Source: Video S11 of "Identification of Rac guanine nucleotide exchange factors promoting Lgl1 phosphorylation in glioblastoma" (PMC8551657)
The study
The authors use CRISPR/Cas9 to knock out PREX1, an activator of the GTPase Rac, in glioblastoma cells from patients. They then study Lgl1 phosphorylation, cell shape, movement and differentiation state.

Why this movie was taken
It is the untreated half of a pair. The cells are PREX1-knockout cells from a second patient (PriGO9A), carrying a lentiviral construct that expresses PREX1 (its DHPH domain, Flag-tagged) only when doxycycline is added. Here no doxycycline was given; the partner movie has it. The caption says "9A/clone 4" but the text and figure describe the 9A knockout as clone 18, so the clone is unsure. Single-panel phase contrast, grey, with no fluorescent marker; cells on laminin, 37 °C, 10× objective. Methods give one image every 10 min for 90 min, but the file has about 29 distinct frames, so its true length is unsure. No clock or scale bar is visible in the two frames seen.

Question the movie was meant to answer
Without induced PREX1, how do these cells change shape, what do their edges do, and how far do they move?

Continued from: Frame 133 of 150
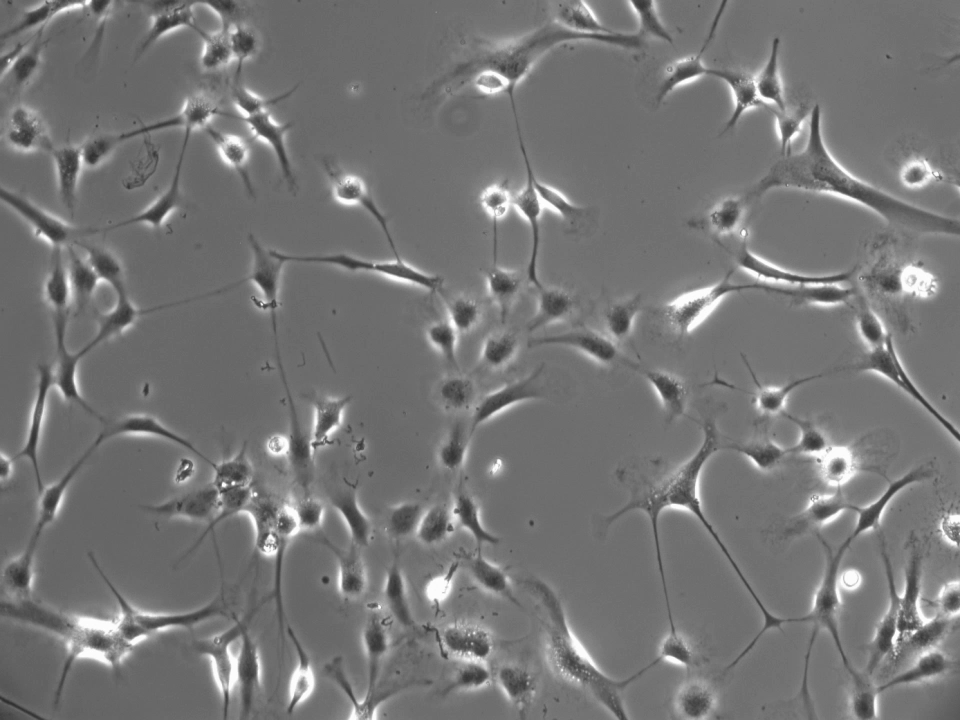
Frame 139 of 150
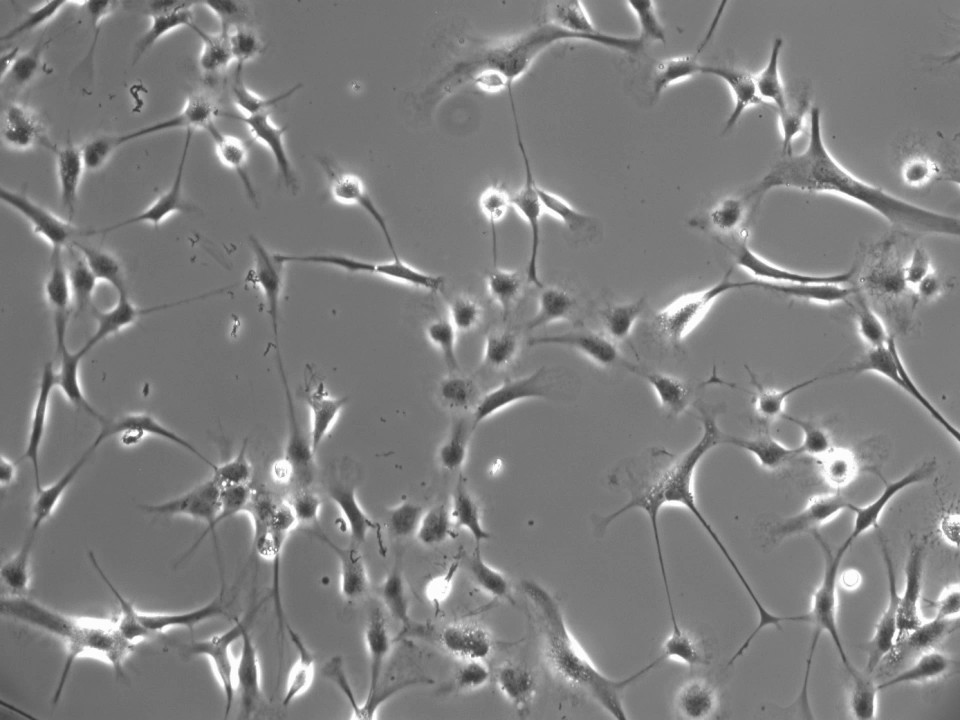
The rounded cell beside the flat cell has most likely finished dividing. Its bright, lobed mass has become two small bodies with dark centres and much weaker halos, lying side by side. That fits daughters re-adhering and starting to flatten after cytokinesis, as integrin grip returns and the cortex relaxes. The small blebs seen just before would then be the cortical blebbing that other dividing cells often show as they exit mitosis. Fragmentation cannot be excluded without a DNA marker, but if this is division, these cells still complete it without induced PREX1.

Elsewhere change is modest. The compact cell at centre-left narrows and draws a pointed tail down toward its neighbour, while near the bottom edge the broad thin sheet between two processes stays open, so at least one sheet here is stable. The bright migrating cell keeps its steady pace into its front lamella, the granular cell keeps its long anchors, and most nuclei stay put.

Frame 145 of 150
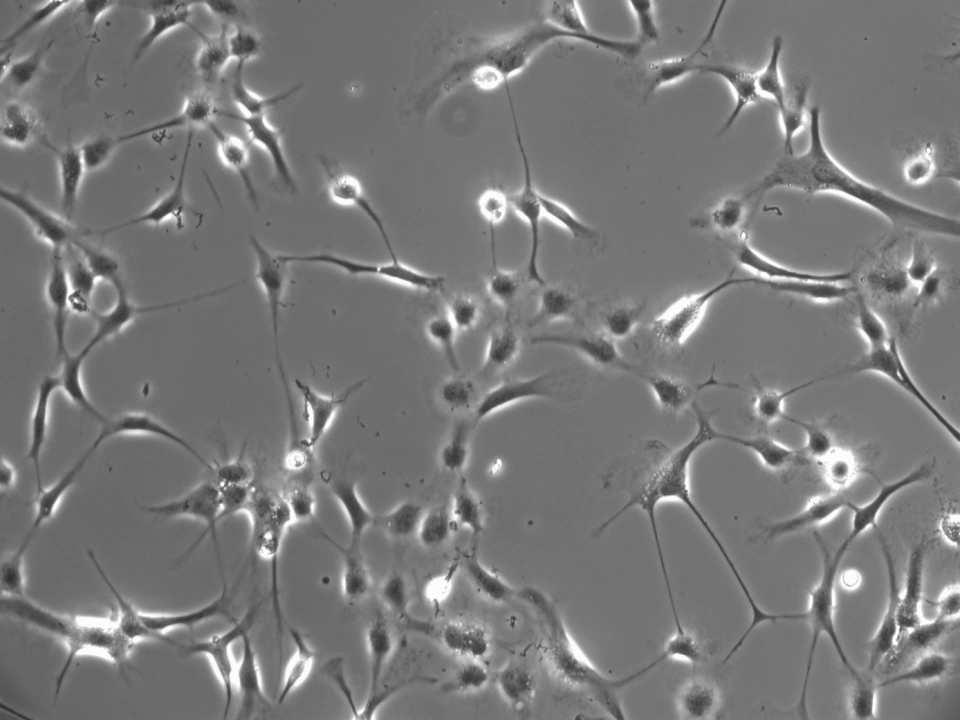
Several cells now let their sheets collapse into narrower, more pointed forms. Fan-like edges thin on the small spindle near the top-centre chain and on the left arm of the granular cell, while a frayed spindle at right sharpens into a tail. Branched actin is probably disassembling faster than residual Rac renews it. Contacts still form: the broad cell near the bottom edge draws its upper end into a process reaching a neighbour. The compact centre-left cell keeps its triangular body, and the wavy strand at its upper corner appears too abruptly to count as a new process; it is more likely a drifting filament.

The bright, lens-shaped cell against the large sheet-bearing cell rounds into a sphere, consistent with mitotic entry or loss of adhesion. The two small bodies beside the flat cell lose more of their halos and spread, the lower one with a short tail, which strengthens the case that they are re-adhering daughters. The bright migrating cell advances only slightly, and most nuclei stay put.

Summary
These glioblastoma cells probably move by coupling actin-driven protrusion at process tips, integrin grip on laminin and myosin pulling; none of these was imaged directly. Timing is given by frame because intervals are uncertain: the file holds 25 distinct images, which at 10 min would span 4 h, not 90 min.

At frame 1 most cells were spindle-shaped or branched, many joined in chains. By frames 13–37 tips were opening small fans, releasing and making contact again, while most nuclei shifted little. From frames 25–73 the upper-centre spindle cell released one end, recoiled, slid toward its remaining anchor and re-flattened. From frames 13–145 the bright cell below the star-shaped cell advanced behind its front lamella at a nearly steady pace. The granular cell repeatedly gained and lost lamellae while keeping long anchors, and from about frame 43 its body crept several nuclear widths away from them. By frame 145 several sheets had narrowed. The population ended much as it began: elongated, connected and mostly local in its movements.

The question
Without doxycycline, the cells stay mostly elongated or branched. Their edges are active but local: fans and broad sheets form (frames 13, 55, 97), then often shrink or shift elsewhere (73, 115, 145). Most bodies travel less than a cell length; 18 other cells followed from frame 13 to 145 moved a median of about one body width. Exceptions are the upper-centre spindle cell (25–73), whose movement was largely recoil, the bright cell (13–145), which advanced about five body widths, and the granular cell (43–145), which moved about three nuclear widths.

The movie answers the descriptive question partly. Without a scale or a firm time base, it gives no speeds. It cannot assign this behaviour to PREX1 loss: that needs the doxycycline partner, parental cells, and checks for construct leak and clone identity. Earlier work found that PREX1 knockdown slows glioblastoma cells from another patient [PMC5352422].

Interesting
1. A bright, lens-shaped cell stays within or on the sheet-bearing cell, shifts with it and rounds by frame 145. It could be cell-in-cell entry (entosis) or a cell riding on top. Low confidence; confocal stacks of differently labelled cells would separate these.

2. Rounded cells have different fates. One probably divided at 133–139, after moving in rounded from the field edge at about frame 91. Another probably divided at 1–13, leaving two small cells beside the larger body that became the migrating cell; whether that one was a third product or a neighbour is unclear. One respread into a spindle (115–145). A branched cell below centre collapsed at 61–67 and stayed bright and ragged to the end, probably dying. The sphere beside the star-shaped cell stayed round from about frame 25 through 115, looking uneven by 145; it may be mitotically delayed, detached or dying. Moderate confidence in the differing fates, low in the causes; histone-reporter imaging with a caspase dye would test them.

3. Some long links persist while others break: the granular cell's long arms and a left-hand chain last across much of the movie. They could be simple adhesive anchors, or resemble the tumour microtubes described in other glioblastoma work. Moderate confidence in persistence, low in identity; connexin-43 staining, dye transfer and laser cutting would test communication and tension.

